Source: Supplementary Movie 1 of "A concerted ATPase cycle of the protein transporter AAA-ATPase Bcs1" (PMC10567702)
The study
Bcs1 is a ring-shaped, seven-subunit transmembrane AAA-ATPase that carries a folded protein across the inner mitochondrial membrane, from the matrix to the intermembrane space (IMS). The authors use high-speed atomic force microscopy (HS-AFM) to film single Bcs1 complexes in different nucleotide conditions. There are no cells: mouse Bcs1, made in Pichia yeast and purified, is put into soy lipid membranes at a low lipid-to-protein ratio, which are then adsorbed on mica.

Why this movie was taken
It is part of the basic description of the two faces of Bcs1. It shows membrane with the IMS side towards the scanning tip, in the apo condition (no nucleotide added), in buffer at ambient temperature. There is one panel and no fluorescent label: colour is surface height, brighter meaning higher. Image size is 100 nm (300 x 300 pixels), 1 frame per second, with a clock from 1 to 215 s. Scale bar 20 nm. Movies were aligned after recording, so plain black borders may be from alignment. The paper does not name the large white areas.

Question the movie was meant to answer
What does the IMS face of Bcs1 look like without nucleotide, how are the complexes arranged in the membrane, and does their appearance change over time?

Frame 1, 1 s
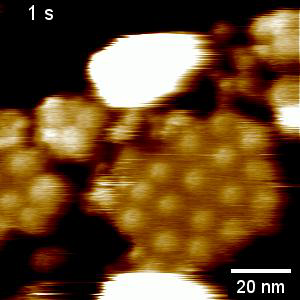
Bcs1 is a seven-subunit AAA-ATPase of the inner mitochondrial membrane. From other work, its ATPase ring and large substrate chamber face the matrix, while transmembrane helices form a basket that narrows toward the IMS. It carries the folded Rieske iron-sulfur protein across for assembly into complex III, and must do so without letting protons leak. Nucleotide binding and hydrolysis are thought to drive the shape changes that pass the cargo through. Here there is neither nucleotide nor substrate, so the movie probes the resting IMS face and any motion it makes without ATP.

In the central membrane patch, the complexes sit as single low domes, each about 5 nm wide at half height, with no visible pore or seven-fold ring. This fits a narrow IMS exit, which in the ADP-bound structure is only about 0.9 nm across (PMC11143374), too small for this tip to be sure of resolving. Most neighbours lie 10–13 nm apart, with a few pairs near 9–10 nm, packed closely but not in a perfect lattice. That spacing is about twice the dome width and close to the 11 nm or so of the apo matrix rings filmed separately in this study, so the broader rings probably touch beneath the membrane.

The taller, lobed cluster beside the patch could be differently oriented or crowded complexes. The saturated masses are taller material of unknown identity. One frame cannot show whether the domes move.

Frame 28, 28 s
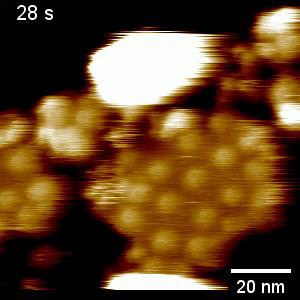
Without nucleotide, the interior Bcs1 complexes hold their places and shape while the edge of the patch already changes. The same interior domes can be matched across these 27 s, with the same neighbours and about a nanometre of wobble or drift. None visibly opens a pore or changes height in a lasting way, which fits a resting IMS exit, although motions well under a second could be missed. A free protein in fluid lipid would diffuse across this field far faster than one frame, so the complexes must be held, probably by contacts between their wider matrix rings, by the little lipid left, and perhaps by mica beneath.

At the margin, one complex-sized dome sinks between about 9 and 16 s to a barely visible swelling and stays low at 28 s. The neighbouring edge site opposite the notch goes the other way: it is near membrane level at 1–5 s, and a dome stands there from about 6 s. These could be edge complexes tilting, sinking or leaving; the two changes overlap in time, so a simple hop from one site to the other does not fit.

Two loose bodies sit near the large mass. One on the patch edge grows tall from about 7 s, and a streaky one occupies the pocket beside the lobed cluster. The notch-side corner is streaked too, so material there moves between scan lines. Heat or the tip probably drives this, with no directed, ATPase-like step.

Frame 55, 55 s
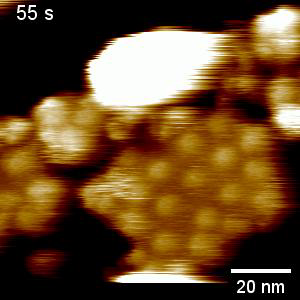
The resting Bcs1 lattice still holds in its interior but loosens at one corner. Most interior complexes keep their single, closed-looking domes and the same neighbours, now over nearly a minute. One central dome becomes about a quarter lower relative to the membrane from about 49 s and stays so in scan after scan to 55 s, while some neighbours keep their height and others dip less. It could have settled slightly in the membrane or changed shape, but uneven tip tracking could do the same, so this is not evidence of a gating step.

At the notch-side corner, domes that could be told apart at 28 s lose definition late in the interval and are smeared into streaks by 51–55 s, although the membrane there remains. Those complexes probably rock or shift between scan lines because they have neighbours on fewer sides. Tip drag, or a small mobile protein there, could look the same. This supports neighbour contacts as a main restraint, since mica alone should hold edge and centre alike.

The tall particle on the patch edge beside the large mass breaks into streaks at 41 s, returns by 46 s and is streaked again at 55 s. That reversibility suggests loose attachment rather than an ATPase cycle, which would need nucleotide.

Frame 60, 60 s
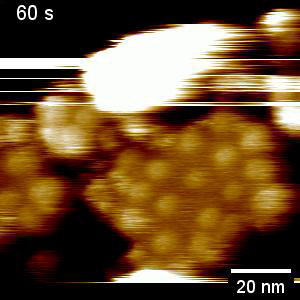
The rim loses a loosely held body while the resting Bcs1 interior stays put. The tall particle that had been flickering on the patch edge beside the large mass is still there at 58 s. At 59 s its site is a wide dark gap, well below membrane level, and it is still empty at 60 s, so the particle and any membrane under it went within about a second. Full-width scan disturbances cross this region at 58 and 60 s, which makes removal by the tip plausible. A separate body already filled the pocket beside the lobed cluster, about 13 nm away, before this; it looks taller and more spread at 59–60 s, so the lost particle may have joined it, but that body need not be the lost one.

The notch-side corner regains some distinct bumps by 59–60 s, so its complexes were probably rocking rather than leaving. One complex at the opposite edge looks taller at 60 s, too brief to call a shape change. Interior domes keep their neighbours and show no pore, so looseness still follows missing neighbours.

The dimming above the patch at 58 s reverses by 59 s and comes with the same scan disturbances, so it is not protein loss.

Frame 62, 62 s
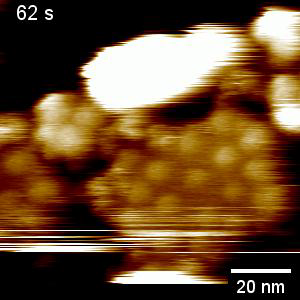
The resting Bcs1 lattice shows no lasting change over these two seconds, and the newest height differences at its rim have reversed. The edge complex that stood taller at 60 s is nearer its neighbours' height at 61 s and close to level by 62 s. It probably tilted or was lifted briefly at a margin with fewer contacts, so it gives no evidence of a gating step. The patch-edge site emptied at 59 s stays dark, while the body in the pocket beside the lobed cluster is now a lower, more diffuse bump in about the same place, which fits loose attachment.

Interior complexes keep their neighbours and closed-looking domes. The lower ones were all present at 61 s, so their loss at 62 s beneath full-width scan disturbances says nothing about the protein.

The lobed cluster keeps its arrangement of about four lobes, so it is a stable assembly rather than mobile debris. Without a resolved seven-fold ring, its identity and orientation stay open.

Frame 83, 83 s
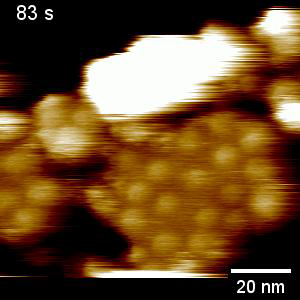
One complex-sized object at the notch-side corner repeatedly changes how firmly it is held, while the resting Bcs1 lattice beside it stays put. Streaky at 62 s, it settles into a compact dome by about 69–73 s, stands much taller than any interior dome at 79 s, and is low and smeared again by 83 s. Probably an edge complex with few neighbours seats, lifts or tilts, and drops back; a loose protein briefly parking there would look similar. A rise this large and reversible, without nucleotide and confined to the margin, is a poor match for a gating step.

The complex at the opposite edge again stands taller at 83 s, as at 60 s, so this rim behaviour recurs.

The lower complexes reappear in their rows once the scan disturbance passes, so none was lost. Interior domes keep their neighbours and closed-looking tops, extending the resting state beyond 80 s. The dark gap beside the large mass looks narrower at 83 s, too recently to call lasting.

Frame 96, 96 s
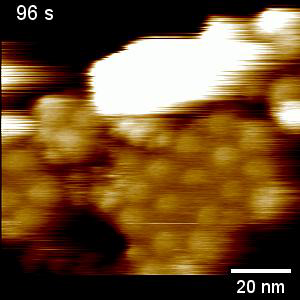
One lobe of the tall cluster beside the patch settles while the resting Bcs1 lattice keeps its arrangement. The lobe nearest the patch stands tallest until 87 s, then is lower at 89 s and stays so through 96 s, while the lobe farthest from it changes little. So the cluster keeps its overall form but is not rigid, which qualifies the earlier note. A subunit or complex may have tilted or sunk, or loose material on top may have left. Scan disturbances nearby at 89 s make a tip push plausible, and the cluster's unknown identity rules out calling this a Bcs1 conformational step.

From 85 s, streaky low material appears between the notch-side corner and the neighbouring small patch, partly bridging them by 96 s. It is probably mobile protein or lipid lingering at exposed edges, not yet a packed complex. The particle beside the large mass breaks into streaks at 92 s, then regains a compact shape.

Interior complexes keep their neighbours and show no pore; the softer domes near the notch at 96 s are not evidence of gating.

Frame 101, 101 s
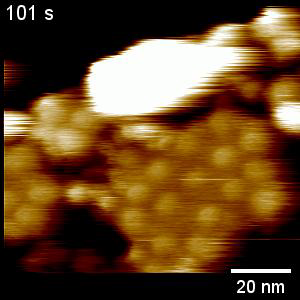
The Bcs1 lattice stays at rest while loose material around it becomes better defined. The diffuse, streaky material between the notch-side corner and the small patch narrows, after several flickers, into a thin chain of small bumps along the notch edge by 101 s, and the area behind it is lower. Probably mobile protein has lodged briefly at exposed edges; the bumps are too small and changeable to call newly packed complexes.

The cluster lobe nearest the patch stands out again from about 98 s, so its earlier lowering was at least partly reversible. Tall, streaky material beyond the cluster fades by 100–101 s, and the far end of the large mass draws back, exposing lower bumps. Loose material may have left, but better tip tracking could contribute, since domes sharpen elsewhere too.

The interior and notch-side domes that looked soft at 96 s are distinct in their old places, so that softening was temporary. None shows a convincing pore or lasting height change.

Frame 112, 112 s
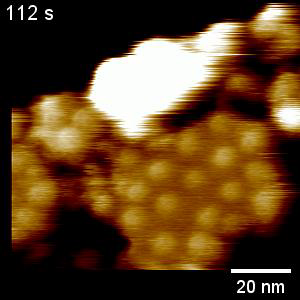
The large mass beside the patch changes shape abruptly, yet the resting Bcs1 lattice next to it does not respond. The particle on the intervening rim gathers from a streaky form at 101 s into a compact, tall one by 107 s. Between 108 and 110 s, a saturated lobe of the mass replaces it and persists at 112 s, while the mass's opposite margin becomes ragged and draws back. Probably the mass shifted and joined or covered the particle, though the particle rising to saturation could look similar. Heat or tip force is a likelier driver than ATPase activity, as no nucleotide is present.

At the notch edge, the bump chain breaks up and flickers. By 112 s, one rounder bump lies about 11–12 nm from its nearest domes, close to lattice spacing. It may be a Bcs1 complex seating at the edge, but one frame cannot establish docking.

Interior complexes keep their neighbours and closed-looking domes. The faint central dome is clearer again, probably through better tip tracking rather than gating.

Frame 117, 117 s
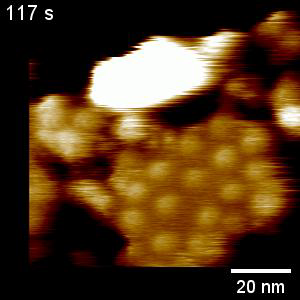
The particle on the rim beside the large mass proves to be a separate object, still held in much the same place, while the resting Bcs1 lattice stays unchanged. Its link to the mass narrows at 114 s, parts at 115 s, closes again at 116 s, and by 117 s it stands alone as a lower, compact dome. This corrects the earlier suggestion that it might have been permanently absorbed: probably the particle and the mass margin only touch or overlap from time to time.

At the notch edge, the rounder bump does not behave like a newly docked complex. It is compact at 114 s, blurs by 116 s, and becomes a ridge about 12 nm long reaching toward the small patch at 117 s. Either one loose protein is tilting and sliding, or several are lodging side by side.

One complex at the opposite end of the patch also smears by 117 s, while interior complexes keep their neighbours and closed-looking domes. Without nucleotide, motion still follows weak contacts rather than gating.

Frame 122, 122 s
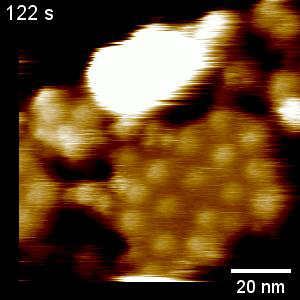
The large mass again leans onto its neighbour at the rim, while the resting Bcs1 lattice beside it stays in place. The mass's margin bulges toward the particle at 118 s. The particle stands tall and almost fused to it at 120–121 s, then is a low, partly overlapped bump at 122 s. This repeated contact without lasting fusion supports two loosely held objects touching, though tip broadening around so tall a mass could exaggerate the overlap.

The ridge in the notch broadens by 119 s, gathers into a compact oval at 121 s and splits into smaller bumps by 122 s. It has not become a stable Bcs1 dome; probably loose protein is rocking or rearranging between two edges.

The complex that smeared at 117 s looks tall at 118–119 s, but its neighbour and the membrane between them rise in the same scans, so most of that is an effect at the end of the scan. At 121 s it stands tall alone and by 122 s it has settled, so it probably rocked at the margin rather than leaving. Interior complexes keep their neighbours and show no pore; two look fainter at 122 s, too briefly to suggest gating.

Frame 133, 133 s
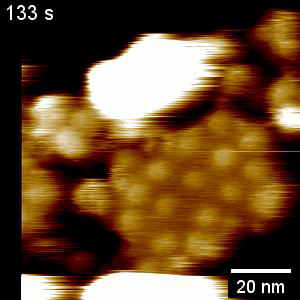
The loose material at the notch edge gathers into one body while the resting Bcs1 lattice beside it stays put. Low and ridge-like from 124 to 126 s, it smears at 127 s and is still irregular at 129 s. By 131 s it is a compact, rounded object that has parted from the small patch, and at 133 s it remains at the lattice edge, about 11–12 nm wide. That is broader than the interior IMS domes and nearer the lattice spacing. It could be a whole Bcs1 complex, perhaps tilted or differently oriented, or several loose proteins clumped together. Earlier compact forms here dissolved within seconds, so stable docking is unproven.

The large mass's arm reaches outward until 127 s, then turns ragged and shortens by 133 s. A dome beside it becomes better defined, and the rim particle touches the mass again.

Interior complexes keep their neighbours and closed-looking tops, including the fainter ones. Over two minutes without nucleotide, change remains confined to weakly held edges.

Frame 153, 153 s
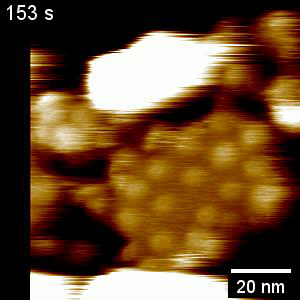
The particle held in the pocket beside the large mass leaves its place, while the resting Bcs1 lattice next to it does not react. It is a distinct bump through 150 s, touching the mass, but at 153 s its site is low and dark. Streakier, slightly taller material now lies on the nearby lattice edge, and the side of the lobed cluster facing the gap looks fuller. Probably the particle hopped or detached, though one frame cannot show where it went or whether it will return.

The rounded body in the notch also fails to dock. It is compact at 136 s, elongates by 140 s, breaks into streaks at 146 s and by 150–153 s is a low, irregular bridge toward the small patch. That favours loose protein over a seated Bcs1 complex, though a poorly anchored complex rocking there remains possible.

Interior complexes keep their neighbours and closed-looking domes, so the apo arrangement now persists beyond 150 s.

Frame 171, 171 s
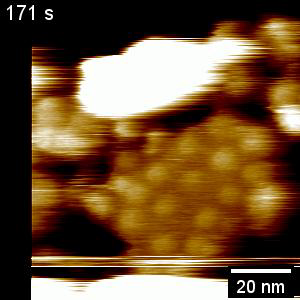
The particle in the pocket beside the large mass is not lost after all: the site that emptied at 153 s is refilled and vacated several times, while the resting Bcs1 lattice stays put. A compact bump sits in the gap between the lobed cluster and the patch at 156 s, spreads out by 159 s, flares up as a tall streak at 160 s and is nearly gone at 162 s. A broad, low bump at 165 s becomes compact and tall at 166 s, almost vanishes by 168 s and is compact again at 171 s. Probably one loosely tethered particle is moving in and out of this pocket within a scan or two, or different particles are using it in turn; the frames cannot separate these.

The lobed cluster also rearranges. Its outer lobe sinks gradually, while the lobe facing the notch is tall from about 158 to 169 s, then lower and smeared at 171 s, so its parts shift semi-independently.

In the notch, loose protein alternates between streaks and a small bump, still without docking. Interior complexes keep their neighbours and closed-looking domes; most are somewhat fainter together by 171 s, so the dimming of the central one is not by itself a sign of gating.

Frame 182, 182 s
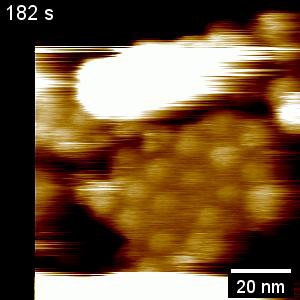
The resting Bcs1 lattice holds through three minutes, while the rim particle loses its compact shape. The particle stands as a distinct bump at 171 s, spreads and lowers by 173–175 s, and remains mostly a faint, low shoulder between the lobed cluster and the patch through 182 s. Probably it sank, flattened against its neighbours or partly left. It has emptied and refilled this pocket before, so permanent loss is unproven. A neighbouring edge complex rises briefly at 173 s and is lower again by 175 s, perhaps jostled by the same loose material.

At the other end of the large mass, a dome that is clear at 173 s becomes obscured by streaks from 177 s; mobile material or tip drag over the mass may be covering it, so the dome need not have gone.

The notch protein still alternates between a bump and streaks, without docking. Interior complexes keep their neighbours and closed-looking domes, with no lasting gating-like change in the absence of nucleotide.

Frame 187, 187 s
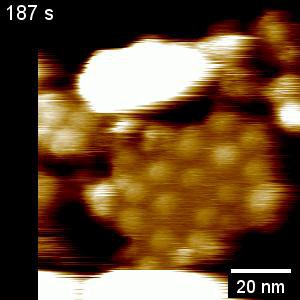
The pocket beside the large mass is refilled again, so the rim particle's fading up to 182 s was not a permanent loss. The site shows only low, streaky material from 183 to 186 s, then holds a small, tall bump at 187 s. A change between consecutive scans fits a loosely tethered particle popping up or hopping back, though a different particle could have arrived.

At the far end of the mass, the streaky edge draws back from 183 s and a low, rounded body shows beside it by 186–187 s. This supports the idea that the dome there had been covered rather than lost. The notch-facing lobe of the cluster also regains a compact form.

The object at the notch-side corner goes from streaks to a compact dome, tallest around 185–186 s and still high at 187 s, repeating its seating-and-lifting behaviour of 62–83 s. Interior Bcs1 complexes keep their neighbours and closed-looking tops; several sharpen, probably from better tip tracking, with no sign of gating.

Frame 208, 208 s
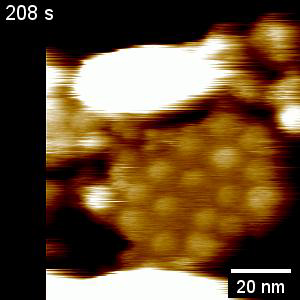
The tall particle in the rim pocket probably hops about 10 nm onto the lobed cluster, while the resting Bcs1 lattice beside it stays in place. Tall in the pocket at 187 s, it is replaced there by a low body at 188 s, and by 190 s a compact bump stands on the cluster's patch-facing side. That bump streaks at 191–192 s, is mostly compact from 194 to 206 s, then smears but remains tall at 208 s. A separate arrival is possible. The lower body stays in the pocket, so the earlier single-particle account may be too simple: one seated object and one loose visitor fit better.

Tall material also bridges the cluster's outer side and the large mass by 208 s, probably mobile protein or the mass shifting. The notch-corner object dips at 189 s, is compact and tall from about 191 to 201 s, low at 202–205 s and tall again at 207–208 s, still rocking reversibly.

Interior complexes keep their neighbours and single, closed-looking domes, with no pore or abrupt change in height during this interval.

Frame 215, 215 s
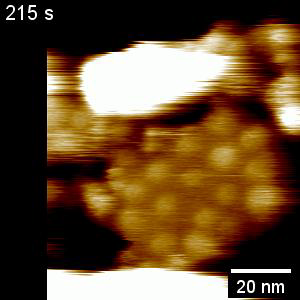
The apo Bcs1 lattice ends the movie in its resting arrangement: interior complexes keep their neighbours and single domes through 215 s, with no visible IMS pore. Their heights do not all match the start. Two central domes and one near the end of the patch are about 40% lower above the membrane than in the first half minute, while another interior dome keeps its full height. The low ones faded over many scans and partly recovered on the way, so uneven tip tracking or slow settling fits better than a gating step.

The loose visitor on the lobed cluster does not stay seated. Tall but smeared at 208 s, it is lower at 209 s, streaky at 210 s, tall again at 212 s, reappears as streaks nearer the large mass at 213 s, and leaves only a low bump there by 215 s. Probably it slid or partly detached. A tall knob on the mass's far end persists to 211 s, then is lower from 213 s, and the bridge to the cluster thins, so the earlier bridging was transient. The notch-corner object again rocks, from tall to low and back to moderate height.

Without nucleotide, most of what moves is weakly held material, probably driven by heat or the tip. The steady interior positions fit a resting, closed-looking exit, although sub-second or sub-nanometre motions remain untested.

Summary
Bcs1 moves folded proteins across the inner mitochondrial membrane. From other work, its wide ATPase ring and chamber face the matrix, and its narrower membrane basket leads to the IMS. Nucleotide is thought to drive the shape changes, and none is present here.

From 1 to 215 s, interior complexes stay single, low domes with the same neighbours, probably held by contacts between their wider matrix rings. The patch edge changes more. One marginal dome sinks by about 16 s and does not return. An edge complex opposite the notch is absent or low at 1–5 s, appears from about 6 s and is tall from about 105 s. A tall particle on the edge beside the large mass vanishes between 58 and 59 s, leaving a gap.

Loosely held material moves most. A separate body in the pocket beside the lobed cluster spreads, empties and refills (101–187 s), and one may hop onto the cluster (187–208 s). Protein in the notch gathers and disperses (101–153 s), and the notch-corner object rocks (62–83, 183–215 s). Heat or tip force is the likely cause.

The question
The movie answers largely. Without nucleotide, each IMS face is a single dome about 5 nm wide at half height, with no visible pore or seven-fold ring. Most neighbours lie 10–13 nm apart, roughly six around an interior complex, in a close-packed but imperfect array. Apo matrix rings, filmed separately, are about 11 nm across, which fits rings touching below the membrane.

Positions are largely stable, but heights drift. Nearly all domes soften together to about half to two-thirds of their early contrast by 97 s and recover by 106 s, which points to tip tracking. Two central domes and one near the end of the patch nevertheless end about 40% lower, while another interior dome keeps its height. No interior complex shows a convincing opening, so a resting, closed-looking exit fits, though tip size and one-second sampling leave small pores and fast motions untested.

What appears to be the same patch was also filmed with ATP, where the authors describe switching between two heights and widths. There, three of nine matched complexes make large one-scan height excursions about three to seven times as often as here, while the other six show little or no increase. One-second scans therefore separate the two conditions only weakly.

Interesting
First, the array adjusts locally after an edge complex is lost. Once the marginal dome has sunk, its neighbour drifts about 1.5–2 nm toward the vacated place, and its distances to two complexes behind it grow from 12.5 to 14 nm and from 14.7 to 17 nm by 105–114 s. A crowded complex near the notch also moves, but only from 9 to 10 nm and from 10 to 11 nm from two neighbours. Crowding may set spacing. Confidence is moderate for the first, low for the second; tracking centres at several packing densities and tip forces would test it.

Second, the edge complex opposite the notch rises while the marginal dome nearby sinks. It may have tilted or lifted where contacts are few, or gained attached protein. Confidence is moderate for the rise, low for the cause. Height traces for edge and interior complexes at varied force would help.

Third, the lowered central domes begin to drop at different times, one at about 49 s and another more gradually. This could reflect different resting conformations, membrane seating or tip tracking. Confidence is low. Repeated scans at other angles, with averaging of each complex, could separate these.

